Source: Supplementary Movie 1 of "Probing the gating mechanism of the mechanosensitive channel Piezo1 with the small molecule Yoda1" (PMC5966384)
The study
The authors use the synthetic small molecule Yoda1 to study how Piezo1, a mechanosensitive, calcium-permeable ion channel made of three identical subunits, is gated. They express mouse Piezo1, its paralog Piezo2 or chimeras of the two in cultured HEK 293T cells, and use calcium imaging and patch-clamp recordings.

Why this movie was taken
It illustrates the calcium imaging assay. HEK 293T cells co-express mouse Piezo1 and the genetically encoded calcium indicator GCaMP6m (shown in greyscale, brighter when intracellular calcium rises). A solution of 100 µM Yoda1 with 1% DMSO is added at t = 10 s. A companion movie films cells expressing GCaMP6m without Piezo1. Single panel, widefield epifluorescence on an inverted microscope, x20 objective according to the methods. Imaged for one minute at 1 frame per second (60 frames), played at 5 frames per second. No clock, labels or scale bar are visible in the frames supplied.

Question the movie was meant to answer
Does GCaMP6m fluorescence in Piezo1-expressing cells change after Yoda1 is added, and if so, when and in which cells?

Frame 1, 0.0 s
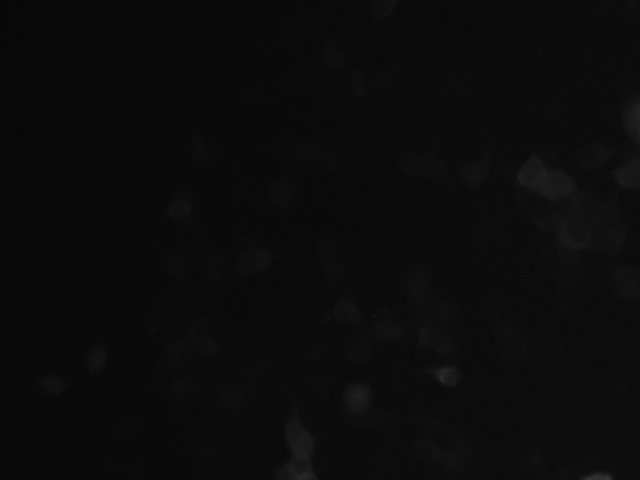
These HEK 293T cells are at rest, holding cytosolic calcium low (typically around 100 nM) against roughly millimolar calcium outside, a gradient maintained by pumps in the plasma membrane and ER. Each transfected cell should carry two foreign proteins: mouse Piezo1, a trimeric cation channel that normally opens when membrane tension rises, and GCaMP6m, which fluoresces more strongly when calcium-bound calmodulin closes around its peptide partner. Yoda1, due at 10 s, is known from other work to favour Piezo1 opening and sensitise it to tension, so the experiment asks whether a chemical alone, without a deliberate mechanical stimulus, lets calcium in.

Before the drug, most cells are barely detectable without brightening, as expected if Piezo1 is mostly closed and GCaMP6m largely calcium-free. A few cells, including an adjoining pair in the cluster and some rounded ones, already shine more strongly. One frame cannot separate higher indicator expression, which varies widely after transfection, from raised resting calcium or simply a thicker, rounded cell body. In several cells the signal forms a ring around a dimmer centre, consistent with a cytosolic indicator largely excluded from the nucleus. Piezo1 itself is unseen, so each cell's own baseline is the fair reference for what follows.

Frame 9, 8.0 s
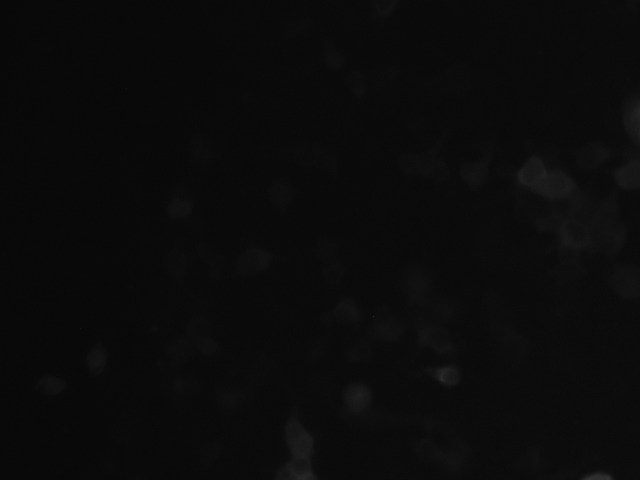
The cells hold cytosolic calcium steady through the last seconds before Yoda1, with no GCaMP6m flash, oscillation or spread between neighbours at this sampling. Pumps and exchangers are presumably balancing a small resting leak, and any Piezo1 open at resting membrane tension is not letting in enough calcium to disturb that balance visibly.

The cells that were brighter at the start, such as the adjoining pair in the cluster, stay brighter, so they were not caught mid-spike. This makes high indicator expression or a thicker cell body more likely, though a sustained high resting calcium, perhaps from a Piezo1 leak, remains possible. A few dim cells look marginally fainter, which could be slight bleaching or focus drift and needs no fall in calcium. The flat baseline means a sharp rise after 10 s would stand out from spontaneous activity, although adding fluid can itself stress the membrane.

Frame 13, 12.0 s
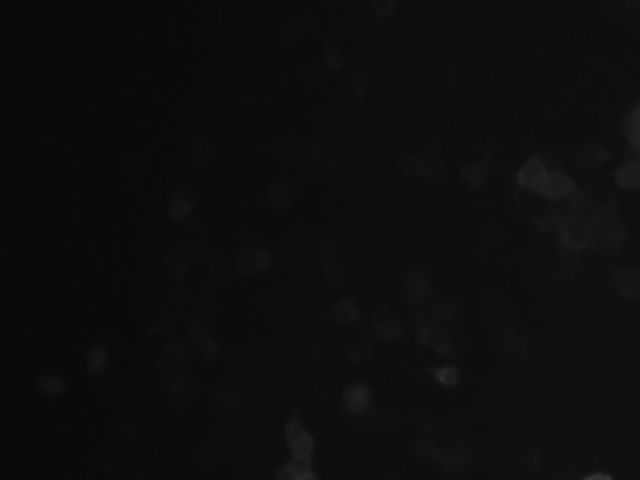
Two seconds after the nominal addition, the cells have not yet mounted a detectable calcium response. The bright adjoining pair, the ring-shaped cell below it and the isolated rounded cells hold their GCaMP6m signal through 11 s. At 12 s the light rises in the cell-free spaces too, as a smooth gradient strongest on the side of the cluster, and the cells do not gain contrast against it, so this haze should not be read as calcium entry.

The haze probably marks the moment of addition, but its source is unclear. The companion movie without Piezo1, given the same addition according to its description, shows no such step, which argues against fluorescence of the drug mix itself. Light scattered by the pipette or fluid, or stray light from responding cells outside the field, remains possible, so the gradient is weak evidence for where Yoda1 arrives first. The drug must still mix, partition into the membrane and act on Piezo1 before enough calcium accumulates to bind GCaMP6m, so a short lag is expected. Any mechanical disturbance from the addition has so far produced no visible calcium rise.

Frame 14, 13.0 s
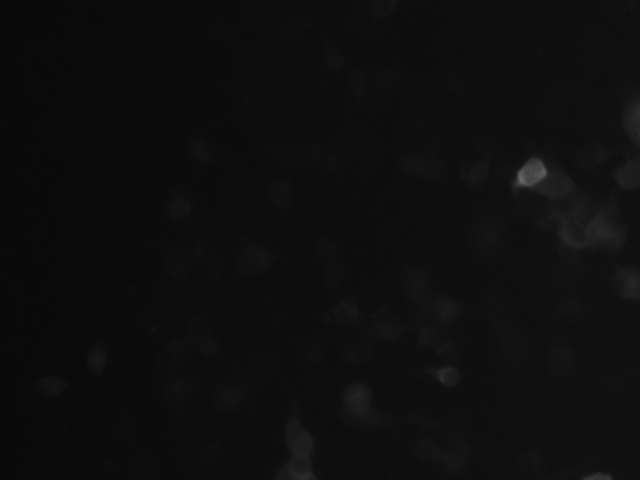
The first clear calcium response has begun: one cell of the adjoining pair raises its GCaMP6m signal about fourfold within one second, throughout its body. Calcium has probably entered through Piezo1 opened by Yoda1, driven by the steep inward gradient and faster than pumps can clear it. ER release could add to it, but in other Piezo1-transfected HEK cells emptying the stores did not reduce the Yoda1 response whereas removing external calcium did (PMC4456433). One frame per second is too slow to show where the rise started.

Its touching partner, similarly bright at rest, stays nearly flat, so resting brightness does not predict this response, and no calcium has visibly spread across their contact within the second. The ring-shaped cell, its triangular neighbour and a cell near the edge beyond them begin to rise. So do some cells well away from the cluster, including a blurred cell in the central group that roughly doubles and, more faintly, the elongated cell. Onset at scattered places in the same second does not look like a front sweeping from the cluster's side. Differences in Piezo1 level or local drug arrival could set who goes first, and flow-induced membrane stress acting on Piezo1 remains possible.

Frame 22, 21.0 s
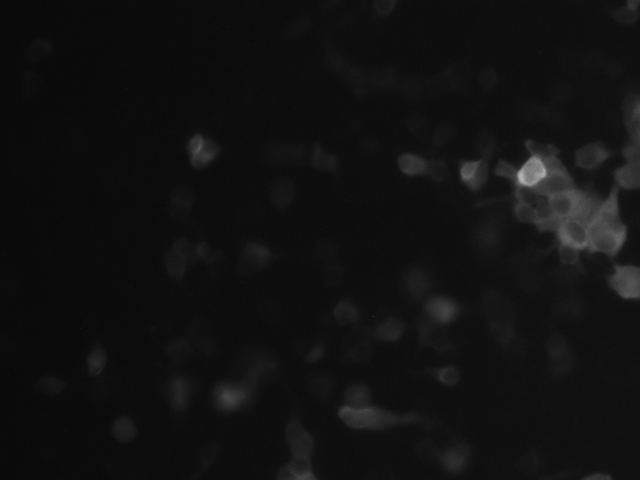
Calcium entry has now spread to roughly two thirds of the cells that will respond so far, each with its own delay and pace. The first responder climbs until about 16 to 17 s and then nearly holds, while the ring-shaped and triangular cells rise more gradually. Distant cells start almost as early: a small group across the field and the elongated cell are climbing from 13 to 14 s and are plain by 16 s. Yet some cells in or beside the cluster become clear only around 20 to 21 s. Distance from the cluster therefore explains little of the timing; differing Piezo1 levels and local drug uptake probably contribute more.

No responder visibly returns to baseline, suggesting that influx keeps pace with pumping. This fits Yoda1 stabilising open Piezo1, as bilayer recordings indicate (PMC4456433), more than a brief jolt from fluid addition. A few cells visible at rest, such as the small tailed one, hardly change; they may carry GCaMP6m but little Piezo1. The first responder's partner has joined too, without any jump: it rises smoothly from about 15 to 16 s and has reached about three times its resting signal.

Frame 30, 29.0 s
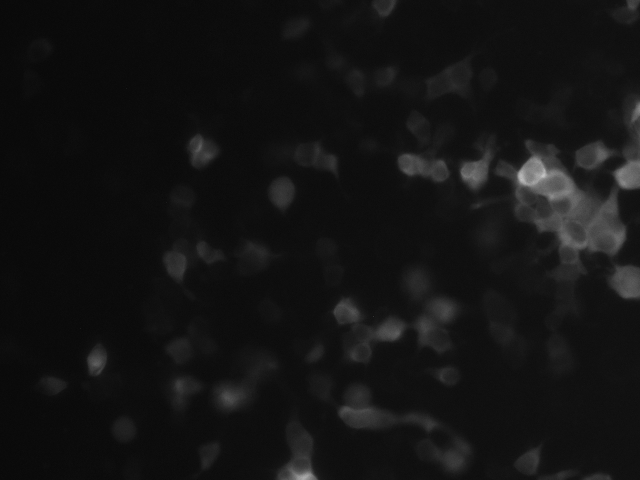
Calcium entry keeps recruiting new cells up to 19 s after the nominal Yoda1 addition. The first responder's partner now stands out and is still climbing at 29 s, on a smooth, accelerating ramp that began seconds after its neighbour's jump. Cells across the field follow at staggered times, many nearly invisible at rest, including a spread, angular cell and a rounded one well away from the cluster. Their dimness therefore reflected mostly calcium-free GCaMP6m, not absence of indicator.

The elongated cell shows calcium rising in sequence along its length: its body is already near plateau at 21 s, and the signal then advances along the slender process, passing the bend by about 29 s. Calcium may be spreading slowly down the process, or Piezo1 there may be opening later; a chain of touching cells responding in turn would look similar.

Slow mixing and membrane partitioning of Yoda1, plus uneven Piezo1 levels, probably set the delays. The first responder and the ring-shaped cell hold near their plateaus. The small tailed cell and a few others visible at rest still barely change, consistent with little functional Piezo1.

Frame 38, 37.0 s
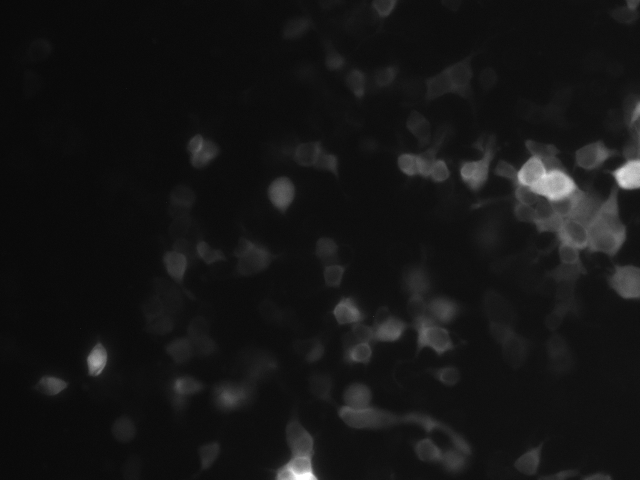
Calcium responses are now diverging from cell to cell: some cells are still filling while the first responder holds its plateau. Its partner keeps climbing and overtakes it by about 33 to 34 s. This rise, spread over some twenty seconds, contrasts with the first responder's one-second jump and suggests that influx only slightly outpaces clearance, perhaps because fewer Piezo1 channels are open or Yoda1 is still accumulating in the membrane. The first responder's GCaMP6m signal stays level while a cell touching it brightens strongly, so either influx and clearance are balanced there or its indicator is close to saturation.

Recruitment also continues far from the cluster. A pair of small, nearly invisible cells mid-field becomes distinct from about 33 s, while two isolated cells on the far side brighten further. The edge cell beside the cluster and the lower of two stacked cells at the field margin rise steeply and approach the display limit. Yoda1's effect thus persists well after fluid addition, making a brief mechanical jolt a poor explanation.

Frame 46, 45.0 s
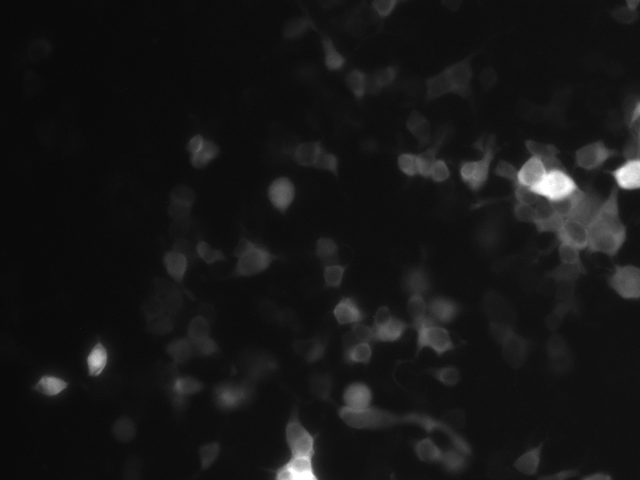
Calcium entry is still outrunning clearance in many cells 35 s after the nominal Yoda1 addition. The first responder's partner keeps climbing until nearly its whole body is white, so camera or display clipping, or GCaMP6m saturation, may hide further rise. The first responder beside it stays high without climbing again, with no sign that its partner's rising calcium adds to its own, though a near-saturated indicator would hide this.

Away from the cluster, a broad angular cell visible since rest, the round cell above the elongated one, and one of the two isolated far-side cells all gain signal gradually. Of the two stacked cells at the field margin, the lower is already near white and the upper now begins its own steep climb, well over ten seconds behind. A tapered cell at the far margin brightens along its body and extension, and a thin curved process mid-field becomes clearer. Calcium therefore rises in slender extensions too, though these cells do not show whether it enters there or diffuses in.

Several small dim cells in the central groups also become distinct, probably reflecting slow Yoda1 accumulation in cells with fewer channels. Other established responders simply hold, consistent with influx balanced by pumping or with a saturated indicator.

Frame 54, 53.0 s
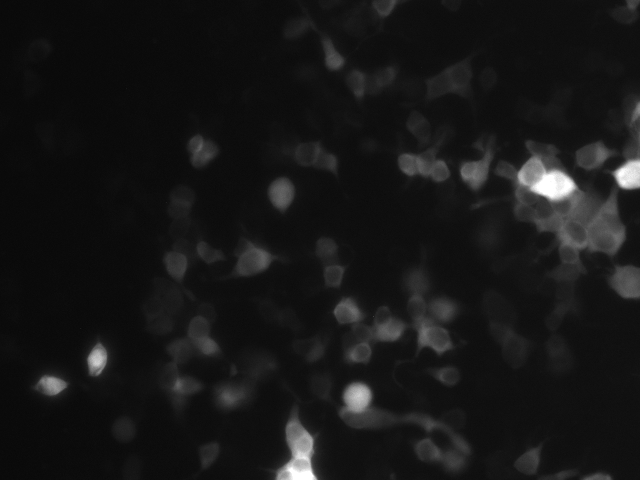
Most responding cells have settled at a steady signal, with no clear return to rest more than 40 s after the nominal Yoda1 addition. Calcium entry may be roughly matched by clearance, but many cells level off at a broadly similar multiple of their own resting signal, so GCaMP6m nearing saturation could also flatten the curves. Against this plateau a few slow responders are still filling. The round cell above the elongated one brightens continuously, while the elongated cell touching it stays flat. The upper of the two stacked cells at the field margin also climbs steeply. As in the cluster pair, neighbours under nearly the same drug exposure behave differently, which favours differences within each cell, probably Piezo1 level or clearance capacity, over uneven mixing this late.

The broad angular cell gains more, and a small cell in the dim group below it climbs strongly through this interval. Even the small tailed cell, nearly unresponsive until now, has begun a slow rise, so it is not wholly without a calcium response. The late-responding partner in the cluster remains near white, where further change would be hidden. Cells keep their outlines, with no visible rounding or blebbing, so the sustained load has not caused obvious damage on this timescale.

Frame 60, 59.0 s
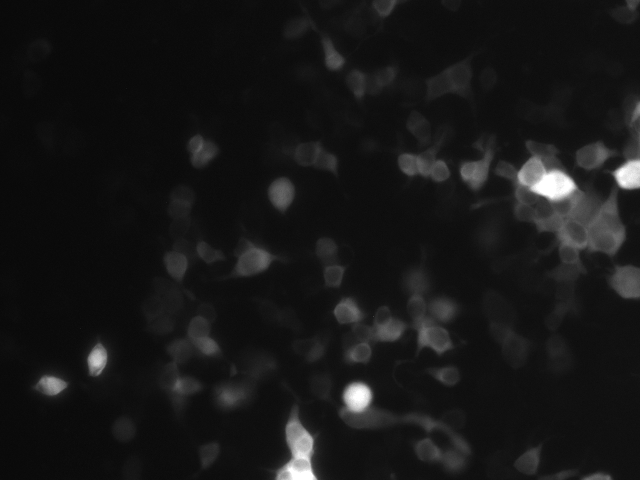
Most cells end the recording at a plateau, with no responder visibly back at rest 49 s after the nominal Yoda1 addition; influx may balance clearance, or the indicator may be near saturation. A handful still rise. The clearest is the round cell touching the elongated one: its GCaMP6m signal climbs steadily to near white, so calcium entry there still outpaces removal, while the elongated cell stays about flat. The upper of the two stacked cells at the margin also climbs, and the small tailed cell creeps up to about twice its resting level. The first responder has slipped by a few per cent, which slight bleaching could explain. No new cell clearly joins, suggesting that recruitment has nearly run out.

Taken together, the cells stayed quiet until about 13 s, then raised calcium with individual delays and rates and sustained it, while a few indicator-carrying cells responded late and weakly. This fits Yoda1 holding Piezo1 open in cells with differing channel numbers, though Piezo1 levels were not seen and store release may add calcium. In the companion movie without Piezo1, cells brighten only about 1.3-fold, which argues against Yoda1, DMSO or fluid addition raising calcium this strongly without Piezo1.

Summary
HEK 293T cells keep cytosolic calcium far below outside calcium, so a calcium-permeable channel held open should load them until clearance matches influx. GCaMP6m stays dim and steady through 11 s. A haze between cells at 12 s probably marks the addition, not calcium. At 13 s one cell of an adjoining pair jumps about fourfold, and a few cells elsewhere begin to rise. About 70% of responding cells have started by 21 s, and recruitment slows until about 46 s. The pair's second cell does not jump: it starts at about 15 to 16 s, ramps smoothly, overtakes its partner by 33 to 34 s and nears the display limit by about 45 s. In the elongated cell the signal advances along the process over more than ten seconds. By 53 to 59 s most cells are level, a few still fill and none is back at rest. The simplest reading is that Yoda1 holds Piezo1 open in cells with differing influx and clearance, though Piezo1 was not seen, and indicator saturation may flatten the plateaus.

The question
Yes: GCaMP6m fluorescence rises after Yoda1. The frames through 11 s show a flat baseline, 12 s shows only haze, and 13 s shows the first clear cellular response, about 3 s after nominal addition. By 59 s the typical cell is about ten times its resting signal, including many nearly invisible at 0 s, with delays of seconds to tens of seconds. A few, such as the small tailed cell, only reach about twofold, and late. In the companion movie without Piezo1, cells brighten by only about 1.3-fold, so most of the response depends on Piezo1 expression; the cause of that small rise is not clear. Which cells respond is answered only partly, because clipping and cells without visible indicator hide some responses.

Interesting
Several of the cells brightest at rest (the pair's second cell, the round cell beside the elongated one, the edge cell) fill late but end very bright: the twelve brightest reach half their rise at a median of 33 s, against 25 s for the rest. Abundant GCaMP6m might buffer calcium and slow its rise, or these cells may carry less Piezo1. Confidence is low to moderate, since the first responder is an exception. Tagged Piezo1 and an indicator-level reference would test it.

Rises range from a one-second jump to ramps lasting over 20 s. Store release might amplify fast responses, but in other HEK cells store depletion did not reduce the Yoda1 response while removing external calcium did (PMC4456433), so channel number or drug uptake seems likelier. The kinetic difference is clear, the cause uncertain. Faster imaging with tagged Piezo1, with and without external calcium, would separate these.

Touching cells can follow very different time courses: the pair's members reach half their rise about 20 s apart. Differing Piezo1 levels explain this simply. Slow transfer between them is not excluded, because the second cell starts only 2 to 3 s after the first and HEK293 pairs are usually joined by gap junctions (PMC11346430). Uncaging calcium in one cell, or mixing Piezo1-positive and Piezo1-negative indicator cells, would test it.

